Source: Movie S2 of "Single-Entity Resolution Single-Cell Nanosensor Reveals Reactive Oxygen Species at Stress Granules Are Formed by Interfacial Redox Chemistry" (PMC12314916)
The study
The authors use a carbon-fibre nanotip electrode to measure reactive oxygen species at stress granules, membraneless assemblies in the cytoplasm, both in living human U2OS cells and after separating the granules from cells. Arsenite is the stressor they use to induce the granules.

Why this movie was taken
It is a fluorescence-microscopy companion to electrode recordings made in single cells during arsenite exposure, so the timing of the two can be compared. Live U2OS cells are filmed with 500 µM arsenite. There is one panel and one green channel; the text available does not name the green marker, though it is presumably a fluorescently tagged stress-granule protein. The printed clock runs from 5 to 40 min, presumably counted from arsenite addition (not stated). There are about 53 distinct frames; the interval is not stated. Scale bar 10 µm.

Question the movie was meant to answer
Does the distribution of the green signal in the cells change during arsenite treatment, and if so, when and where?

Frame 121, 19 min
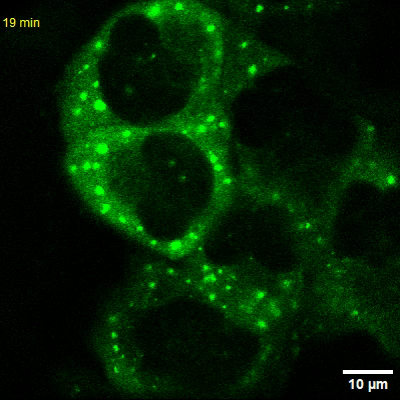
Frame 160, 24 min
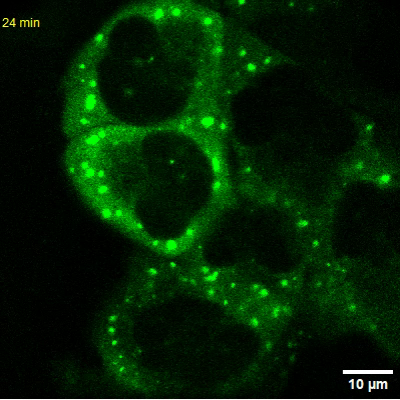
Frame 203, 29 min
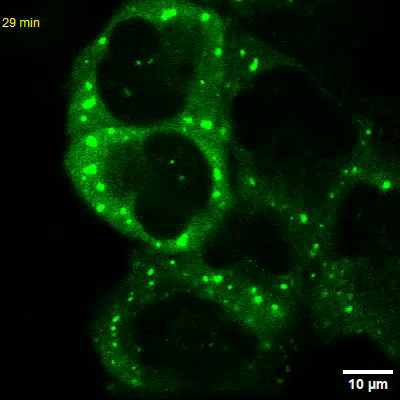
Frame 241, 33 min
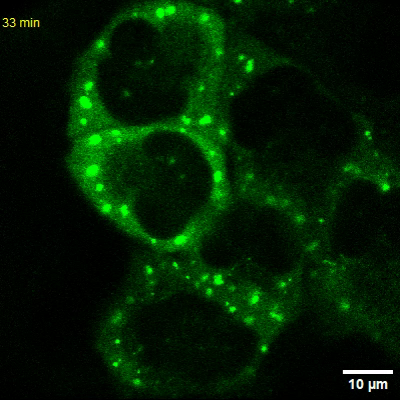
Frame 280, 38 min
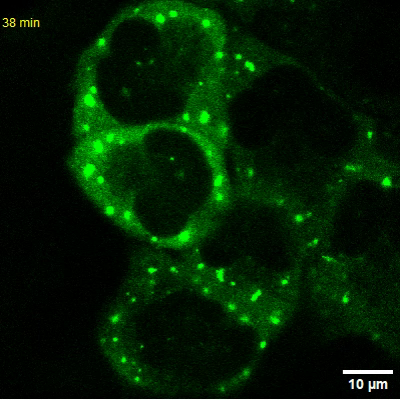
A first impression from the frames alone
Two granules appear to meet, part and meet again without merging. Seen: what looks like the same small granule touches or nearly touches the large one at 24 min and 27 min. It sits several micrometres away at 29-34 min, closes up again at 36-37 min, and is distinct at 38-40 min. The notes treated these contacts singly; as a series they show repeated failed fusion by a granule that itself formed by fusion at 15-19 min. Inference: either the granules stiffen or gain a surface barrier after about 20 min, or the pair is tethered to a shared structure (ER, microtubule or mRNA) that lets it approach and recoil. Depth overlap and identity loss between the roughly 1 min samples are the main alternatives.

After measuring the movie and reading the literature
Two stress granules touch repeatedly yet stay separate
In one arsenite-treated cell, a small stress granule looks joined to a larger one three separate times in flat images and is seen apart again each time; whether the two really touched cannot be told from this movie.

The needed test, whether the granules touch in depth, cannot be run: the movie is one optical section, clipped, at one image per minute. All below concerns 1 pair in 1 cell.

Stress granules labelled with G3BP1-GFP grow partly by merging. The reader saw a pair that met and parted. That is in the pixels. The larger granule forms from two spots at 15-17 min and is round by 18-19 min. A smaller neighbour then shares an outline with it in three bouts, at 23-24, 27 and 37 min, with a bridge at 65-84% of peak brightness; two independent scripts agree. Elsewhere from 25 to 40 min the bridge is 6-39%, except 51% in the dim 35 min image, and the edges are up to 3.5 um apart. None of the 3 bouts ended in merger. Identity is fair from 23 to 34 min, uncertain before, and weak across 35 min, so the last bout could involve another granule. A looser threshold joins the pair at more time points.

The reader's first idea, stiffening after 20 min, is disfavoured as a general rule. Three other late groupings that I picked by eye, two in the same cell and one in the lower cell, joined and stayed joined to 40 min (3 of 3). Against my reading, the cluster lost area on joining, which could mean part left focus, and the lower-cell pair stayed elongated, which is slow relaxation. The second idea, a tether, is untested; it is not required, because the pair's distance varies as much as that of most nearby pairs.

I favour drift in a narrow strip of cytoplasm, with near-misses or depth overlap read as contact. Whole-field focus changes do not track the contacts. A pair-specific barrier remains open, and the contrast with joined groupings nearby is the best argument for it.

The paper uses the movie only for onset at 13-15 min; Figs 1-5 and the supplement show no granule encounters. Methods state 30 s imaging, so about half the images may be missing from this file (inference). The nearest paper reports growth by fusion in the same cells; others give possible barriers. What remains new is a single, ambiguous case. Two other movies gave 0 of 2, in a survey that caught only 1 of 3 known bouts.

Decisive test: fast z-stacks with a microtubule or ER marker, scoring fusions per true contact.

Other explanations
1. True contact with a barrier to merging local to this pair (microtubules or ER on the surface, elastic skin, stable cores): about 0.28. For: repeated joined outlines; bending rigidity and microtubule enrichment published in U2OS granules. Against: no direct evidence of contact; no filament or ER marker.
2. General stiffening after about 20 min: about 0.05. Against: 3 of 3 other late groupings joined and stayed joined. Same cell, cluster near (92,171): separate spots at 22 min, one outline from 26-27 to 40 min. Same cell, pair near (126,212): resolved 27-30, bridged 31-32, one spot 33-40 min, total area 2.0-2.8 before, 1.7-2.5 after. Lower cell, pair near (254,296): bridged 30-31, one body to 40 min. For stiffening: that last one is still elongated with two maxima at 37-40 min; the cluster's area fell from 5.4-7.0 to 3.5-5.8 um2 at 27-38 min, so part of it may have left focus rather than fused. The cluster also touched and resolved (21-22 min) before joining. These 3 were chosen by eye, not a complete census.
3. Fusion then fission between images: about 0.04. Against: constant area, weak. Fission is known, mainly in disassembly.
4. A different small granule at some encounter: about 0.03 overall, most plausible before 23 min and across 35 min.
5. Splices, focus drift or display scaling as cause: small.

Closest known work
Nearest: PMC5014549 (opened, passages). Same cell type, GFP-G3BP1 and 0.5 mM arsenite; granules appear at 13-15 min and grow by accretion and fusion; model of cores docking through shells. What is left as new: one pair seen joined in outline and apart again in 3 bouts; the passages read do not describe this.
PMC9106579 (opened): U2OS arsenite granules; microtubules denser around granules and adhesive to surfaces; elongated shapes relax. Offers a possible barrier; no contact outcomes in passages read.
PMC10191439 (opened): U2OS G3BP1-GFP; bending rigidity, irregular shape, not simple liquids; no pair encounters in passages read.
PMC10088059 (opened): ER tubules at 100% of scored stress-granule fissions, in disassembly, 5 s frames.
PMC3132543 (opened): review; microtubules needed for granule movement and coalescence.
PMC10104779 (opened): in a synthetic system collisions nearly always coalesce; contrast case.
PMC8514506 (opened): in vitro, shear relaxation sets fusion speed.
PMC11788481 (not opened, abstract): simulated kinetic arrest of coalescence.

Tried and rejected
Focus drift as cause: no correlation, noisy proxy. Blob counts at a 50% threshold joined the pair too readily (also at 21, 25, 26, 35 and 39 min), so bridge depth and edge gap were used: the exact contact list depends on threshold. Material transfer by summed intensity: not usable, clipping. Automated survey: 1 pair in main, 0 of 2 in others, poor sensitivity. Tether: distance fluctuation not unusually small. General stiffening: against by 3 of 3 late groupings, two of them with caveats. Cannot be run here: depth overlap, microtubule or ER tether, photobleaching recovery, second-scale contact.

